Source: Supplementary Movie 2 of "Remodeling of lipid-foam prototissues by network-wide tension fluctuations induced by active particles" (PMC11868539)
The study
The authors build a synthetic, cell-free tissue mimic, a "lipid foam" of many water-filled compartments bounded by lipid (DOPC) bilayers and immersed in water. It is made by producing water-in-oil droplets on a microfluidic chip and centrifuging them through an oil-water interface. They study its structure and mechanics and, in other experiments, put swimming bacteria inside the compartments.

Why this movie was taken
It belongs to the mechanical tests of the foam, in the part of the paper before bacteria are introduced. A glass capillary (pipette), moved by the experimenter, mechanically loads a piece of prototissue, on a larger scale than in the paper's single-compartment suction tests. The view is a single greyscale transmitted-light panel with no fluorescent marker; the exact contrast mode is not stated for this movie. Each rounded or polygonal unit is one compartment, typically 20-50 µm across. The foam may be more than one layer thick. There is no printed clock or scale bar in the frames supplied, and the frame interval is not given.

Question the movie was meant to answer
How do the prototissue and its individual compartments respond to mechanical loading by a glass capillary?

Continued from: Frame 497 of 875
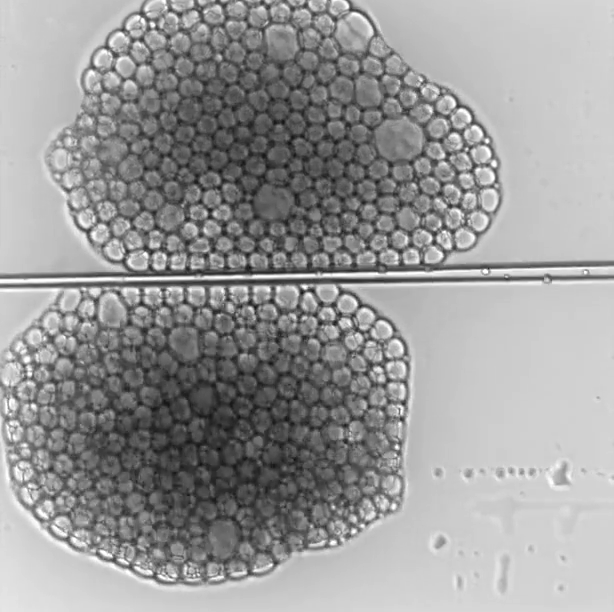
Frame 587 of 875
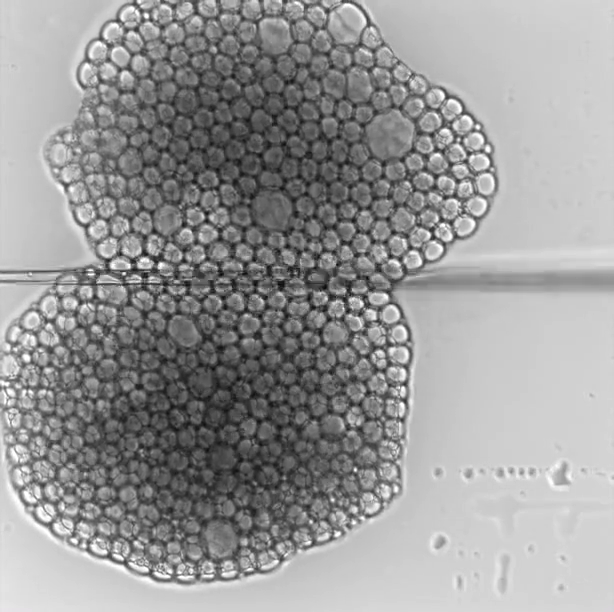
The two cut edges are brought together again and now meet along a broad front. The lower piece first follows the glass a little farther: its large compartment shifts forward, its right corner is drawn inward and the notch in its far margin smooths out. Both pieces then nearly hold still during a long pause, so most of the stretch and compression is sustained without visible large-scale rearrangement.

Late in the interval the glass lifts out of the focal plane, first at the right side and later at the left, and the gap zips shut in the same order as rows from both sides close over its path. Closure therefore follows the removal of the obstacle, and the two pieces are ready to advance wherever the glass clears. The upper piece's central large compartment moves back toward the gap and its edge spreads forward, while the lower large compartment advances about half as far. Release of the upper piece's compression, another sign of elastic recovery, thus contributes most, but the lower piece also moves in.

The scalloped fronts seem to interlock, leaving concave notches at both ends. Whether shared bilayers have re-formed, or the rows merely touch or overlap around the glass, needs a pulling test. No rupture is clear.

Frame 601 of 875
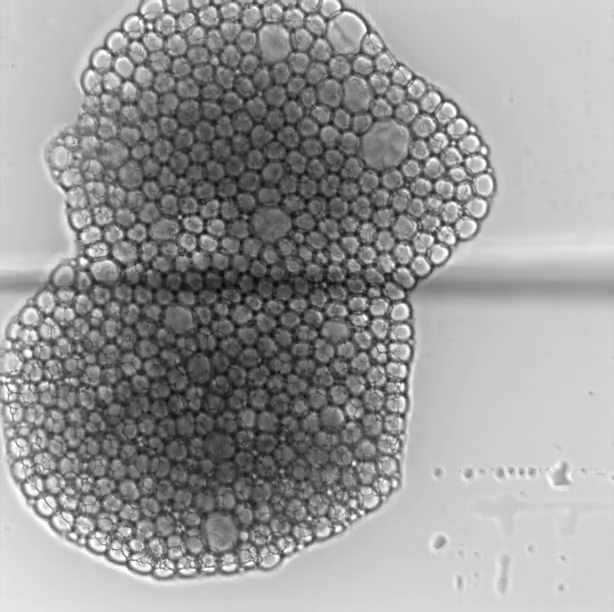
The foam closes into one continuous-looking piece as the glass leaves the gap, with both sides now converging. The upper piece leads slightly: its central large compartment moves toward the seam quickly, then almost stops, while its upper part follows less far, as expected from elastic release of compression. The lower piece ends up moving nearly as far; its oval large compartment rounds up, and even its far margin follows by about half.

Simple recoil of a stretched lower piece would pull its front away from the seam, so its advance suggests that contact between the fronts, or lingering grip on the glass, draws it forward. Rounded compartments pack across the former cut, and both end notches shift outward, widening the contact. Lipid-coated surfaces are probably adhering and may be forming new shared bilayers, reducing exposed surface. The capillary's shadow obscures the seam, so overlap remains possible without a pulling test. No rupture is clear.

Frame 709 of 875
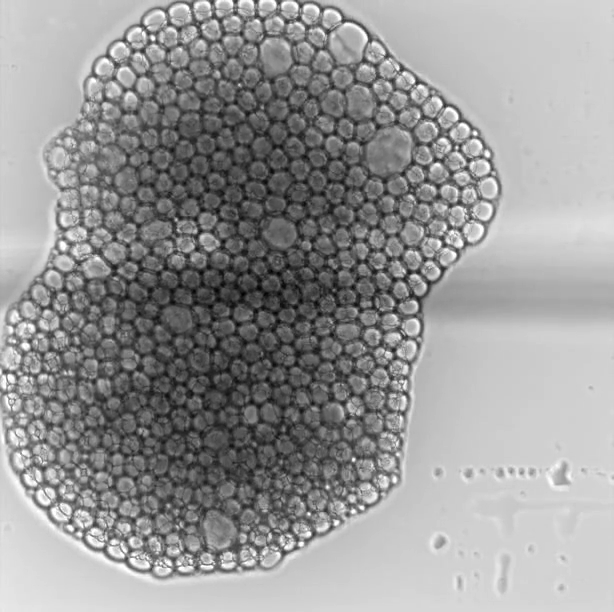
The two rejoined halves now heal toward a more compact shape. The upper piece keeps moving toward the seam, fast at first and almost stopping about halfway through. It does not slide as a block: the large compartment near its outer margin moves almost twice as far as the central one, while the left projection stays anchored. The far part thus catches up with the front that led the closure, so the upper piece shortens toward the seam, as expected if it is still relaxing stretch built up when its front sprang forward. The lower piece's bottom margin and large compartments hardly move.

At the seam, compartments spread outward in both directions. The left notch smooths into a shallow curve, the right notch moves out, and the neck widens by about a tenth, mostly early. This happens as the glass goes further out of focus, so grip on the capillary is a less likely driver. Adhesion between lipid-coated surfaces probably pulls the junction wider, as when two drops coalesce, until floor grip or packing stalls it.

The movement is not all smooth: just above the seam, a few compartments rearrange abruptly within a few frames, probably exchanging neighbours or moving between layers. Packing across the former cut looks continuous and no rupture is clear, but new shared bilayers remain an inference without a pulling test.

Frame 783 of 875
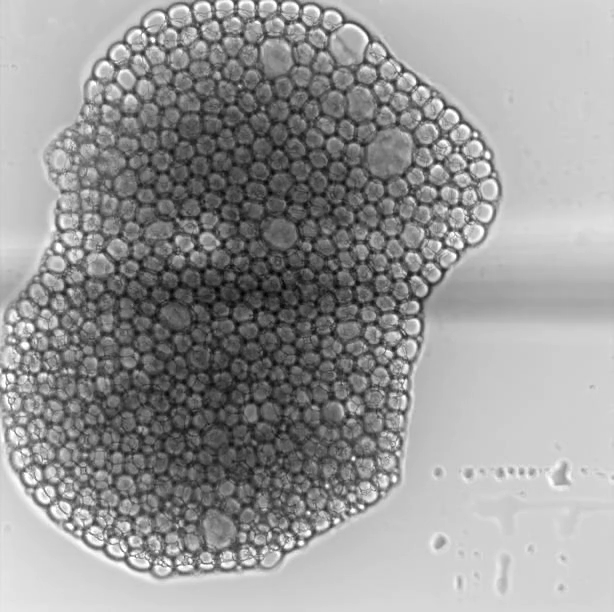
The healing foam has almost stopped changing shape, and what remains is small and mostly confined to the seam, partly as abrupt local remodelling. At the left notch, a bright faceted compartment becomes rounder early in the interval, its contacts with neighbours shift, and the outer compartments beside it slowly edge outward and make the notch slightly shallower. Later, just inside the right notch, a small compartment outline that had been stable disappears within a few frames, and the compartments around it close over the space. It may have slipped out of the plane, fused or burst; either way, neighbours change contacts without any push from the out-of-focus glass, which stays still. The large compartments of both halves and the far margins stay essentially in place, so the earlier shortening of the upper piece has ended.

The tissue therefore keeps a waist and two notches instead of rounding up as a liquid drop would. Membrane tension and adhesion still favour less exposed surface, but in other foams packed bubbles hold stress elastically and swap neighbours irreversibly only when local stress exceeds a yield value (PMC12533193). Jamming of this kind, together with floor grip, probably halts the healing here, with the few sudden rearrangements marking sites that still yield. Bonding across the seam remains untested by pulling.

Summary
The prototissue behaves as a cohesive, cell-free soft solid that yields locally. Shared bilayers transmit force, nearly incompressible water makes compartments trade width for depth, and most neighbours stay together. It is at rest until about frame 230. By frame 247 the capillary presses into it and the foam spreads, then parts along the glass by about 277. From 315 to 367 the upper piece is pushed, then dragged, stretched and released; its freed edge compartments round up quickly, while its overall stretch relaxes slowly and partly through sudden local rearrangements (395–409). From 367 to 491 the lower piece is repeatedly compressed and pulled: its compartments flatten or elongate reversibly, its centre slides between gripping corners, and its front row sticks to the glass. During the hardest push its largest compartment collapses abruptly (465–469). Between 491 and 555 both pieces are loaded and held. The glass then lifts and the gap zips shut from right to left, forming one continuous-looking foam by 601. The seam widens until about 709; later change is slight, apart from abrupt local remodelling (about 749), and a waist remains to the end. Adhesion probably drives this closure; jamming and floor grip probably arrest it.

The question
The movie answers this partly: clearly for shape and movement, but not for force. Compartments deform and at least partly recover: they flatten under pushing (361, 449), form columns under pulling (431, 487), and round up unaided after release (295, 367). The tissue transmits tension and compression, slides where floor grip fails (379–497), and divides under concentrated loading (255–367). After load is removed it keeps remodelling in small, sudden steps. Most recognisable compartments survive, so division probably runs mainly between compartments, but survival has a limit: the largest lower compartment very probably ruptures under sustained compression. The pieces rejoin visually (587–783), but no pulling test shows whether bonding is restored. Without force, scale or time, stiffness, yield stress and viscosity cannot be measured.

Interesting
1. The rejoined foam stops with a waist (709–875). This could mean adhesion remakes bilayers until a yield stress or floor grip halts rounding. The arrest is clear; its cause is uncertain. Pull the halves apart after different contact times, use labelled lipids to detect new shared bilayers, and repeat on a non-stick floor.

2. The lower piece's largest compartment stays sharp into the pause of the hard push, then vanishes within about four frames while the glass is almost still (465–469), and its neighbours cave in. A second large compartment survives the same push and re-expands. Delayed failure under held load could mean that size, position or slow thinning of a membrane sets the breaking point. Confidence in rupture is high, in the cause low. Fill compartments of several sizes with dye and follow them in three dimensions under held compression.

3. The upper piece peels from the glass by 367, whereas the lower front stays attached through strong pulling at 431–487 and only partly peels by 491. The upper piece had been compressed too, but more briefly, so longer or harder contact may strengthen adhesion. Confidence is moderate for the difference, low for the cause. Vary pressing force and contact time, with bare and passivated glass, and measure detachment force.

